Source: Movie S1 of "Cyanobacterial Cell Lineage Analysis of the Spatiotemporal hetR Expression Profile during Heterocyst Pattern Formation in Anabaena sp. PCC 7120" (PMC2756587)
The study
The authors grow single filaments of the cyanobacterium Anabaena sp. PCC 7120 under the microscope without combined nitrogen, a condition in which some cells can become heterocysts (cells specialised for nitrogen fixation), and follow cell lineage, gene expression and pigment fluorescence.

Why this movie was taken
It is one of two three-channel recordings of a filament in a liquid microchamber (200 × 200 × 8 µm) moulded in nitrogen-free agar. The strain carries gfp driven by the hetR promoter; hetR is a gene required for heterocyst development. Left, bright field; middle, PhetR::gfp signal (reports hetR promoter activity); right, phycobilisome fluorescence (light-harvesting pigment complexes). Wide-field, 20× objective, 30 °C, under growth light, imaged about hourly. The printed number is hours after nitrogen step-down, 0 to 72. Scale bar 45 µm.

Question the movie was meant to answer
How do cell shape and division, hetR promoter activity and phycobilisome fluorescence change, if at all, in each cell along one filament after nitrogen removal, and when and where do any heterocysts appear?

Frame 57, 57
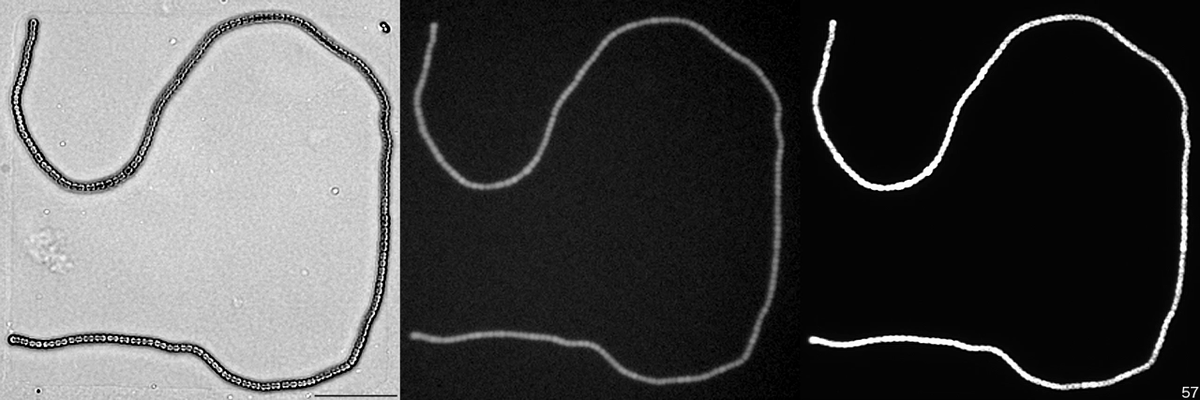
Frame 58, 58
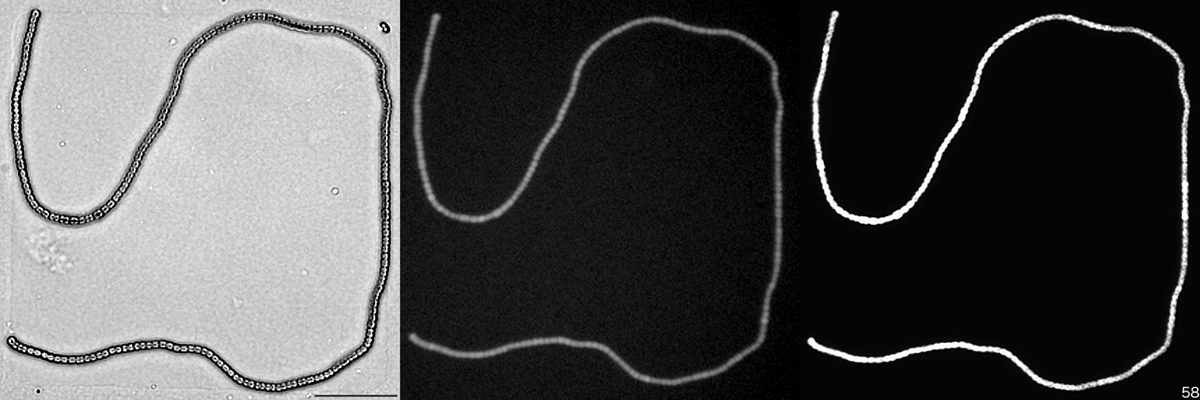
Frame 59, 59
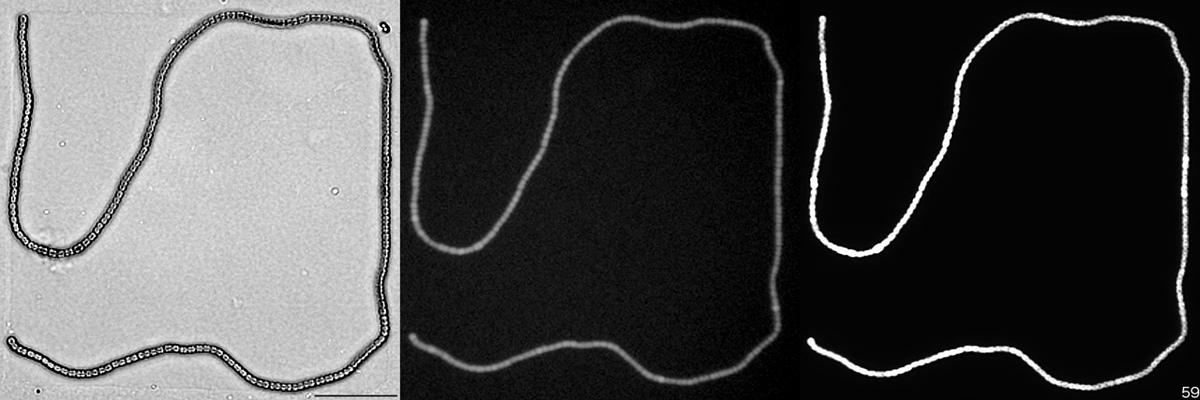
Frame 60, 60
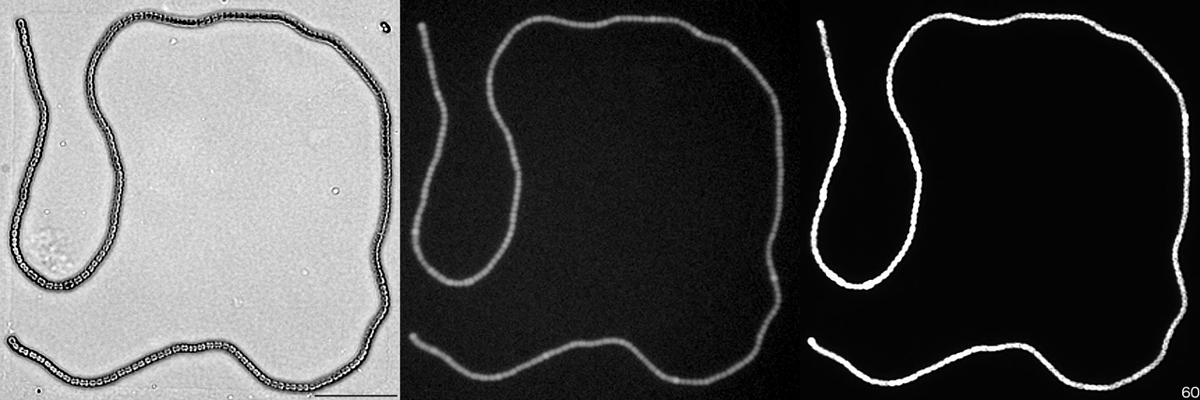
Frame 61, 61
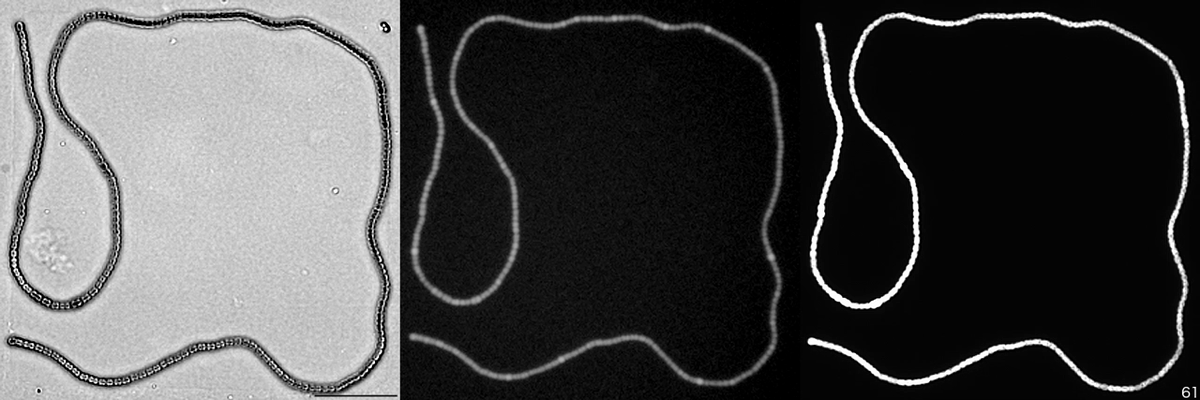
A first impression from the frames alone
A long-lived bulging vegetative cell ends as the site where the filament breaks. A few bulging bodies, wider and brighter in phycobilisome fluorescence than their neighbours, stay recognisable on the moving loop for over ten hours. One remains plainly visible at hours 67 and 69. At hour 72 the chain is open at that place, with only a faint remnant. The filament therefore breaks at a cell that was visibly abnormal long beforehand, not at a nearly dark candidate heterocyst. Inference: the bulge may mark a division, cell-wall or turgor defect, and lysis of that cell may have cut the chain. Bending strain alone is a weaker explanation, because sharper bends elsewhere survive. This is a single event.

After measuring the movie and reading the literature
Filament snaps where a swollen cell vanishes
In one growing chain of cyanobacteria, one of six swollen, pigment-rich cells (or its newly formed pair of daughters) vanished within an hour and left the chain broken there; the authors' own family tree suggests it had gone about 25 hours without dividing.

What could not be tested comes first: there is no death or membrane dye and no image between hours 71 and 72, so lysis is inferred; and the link between bulging and slow division rests on hand-read positions in the authors' lineage, without a chance test.

Anabaena filaments are chains of cells sharing one envelope, so losing one cell can cut the chain. The first reader saw a bright bulging cell persist for hours and the filament open there at hour 72. The pixels agree. The body is present at hours 69, 70 and 71, and at hour 72 the chain is open in all three channels. Its phycobilisome peak falls from 241 to at most 34 over background 5. Both ends are ordinary cells; the nearest proheterocyst is intact about 20 px away. The bulge holds position 0.288 at hours 57 to 61 and is 7.0 to 7.8 px wide at hours 57-68 against flanks near 5 px.

The count limits the claim: one of six bulges broke, in one filament. The widest survived. The doomed one narrowed to 6.5 px by hour 71 as the filament dimmed, so no final swelling was measured.

The authors' lineage gives the best clue. In Fig. S2A two sister lines near cell 137 of 473 stop at about hour 72, with a matching gap in Fig. S3A. Their mother is drawn undivided for about 25 h; sibling vegetative cells took 9.8 +/- 1.9 h. Three other bulges lie near branches undivided for 21 to 28 h, so four of six match, within about four cells; two do not, and slow branches lacking a bulge were not counted. The likely reading is lysis of a division-delayed cell or its new daughters. Whether delay caused it is unknown. Bending strain and photodamage may contribute; the authors warn of harmful irradiation.

No other movie repeats the full event (0 of 3). The matching microchamber Movie S2 shows no break. On flat agar, swollen cells turn to ghosts in Movie S4, and a terminal cell pales in Movie S3.

The authors report fragmentation after abnormal expansion on flat agar, not in this chamber. Depleting ZipN or FtsZ makes Anabaena cells enlarge, detach and lyse. What remains new is one spontaneous cell followed hour by hour. A useful test would score interdivision time, width and lysis in many filaments under lower light with a death dye.

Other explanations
1. Mechanical breakage by buckling in the chamber, with the bulge as weak site (about 20%). For: the filament is folding hard and the ends spring apart. Against: the bulge is on a gently curved stretch and sharper bends survive (by eye, not measured); a pure snap at a septum should leave a bright cell on one end and does not. Strain as the trigger of lysis is not excluded.
2. Photodamage from repeated excitation (about 35% as a needed condition; can be true together with the best explanation). For: the authors say the six-fold irradiation may be harmful. Against: equally bright cells survive. Untested.
3. Break at a heterocyst junction, under 3%: nearest is about 20 px away and intact.
4. Whole bulge detached or left the focal plane (about 7%). No free bright body is seen at hour 72; a faint thread spans the gap in bright field.
5. Programmed sacrifice to fragment the filament, under 5%: one event, no support.
6. Display, splice or saturation artefact, under 2%: the break is in all three channels.

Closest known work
Nearest opened: PMC6391411. Anabaena depleted of the division protein ZipN elongates, enlarges, sheds cells from filaments and lyses. Same: impaired division, enlargement, lysis, loss of filament integrity. Differs: engineered depletion, many cells, days. PMC6175996 (opened): FtsZ-depleted Anabaena enlarges, rounds, detaches and lyses, with lysed cells seen in filaments; differs in the same way. PMC2756587 (source, opened): abnormal expansion, then fragmentation and bleaching on flat agar, and an uncommented lineage end here. PMC7065334, PMC5623728, PMC6282017: search results only, not opened. What is left as new: one hour-by-hour record of a single spontaneously bulging cell, without imposed division-gene depletion, from bulge to break, and its probable match to a 25 h undivided branch.

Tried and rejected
Break at a septum beside an intact bulge: rejected, no bright body on either end. Break at a heterocyst: rejected. 'The widest bulge breaks': rejected, the one at 0.199 is wider and survives. Terminal swelling before the break: not found, mask width fell from 7.8 to 6.5 px. Axial length as a division test: too noisy (extent 3-19 px) with saturated pixels. Tracing of the whole strand failed at hour 62; later tracking used local strips for the doomed bulge only. Curvature judged by eye only. Repeat in Movie S2: not found.

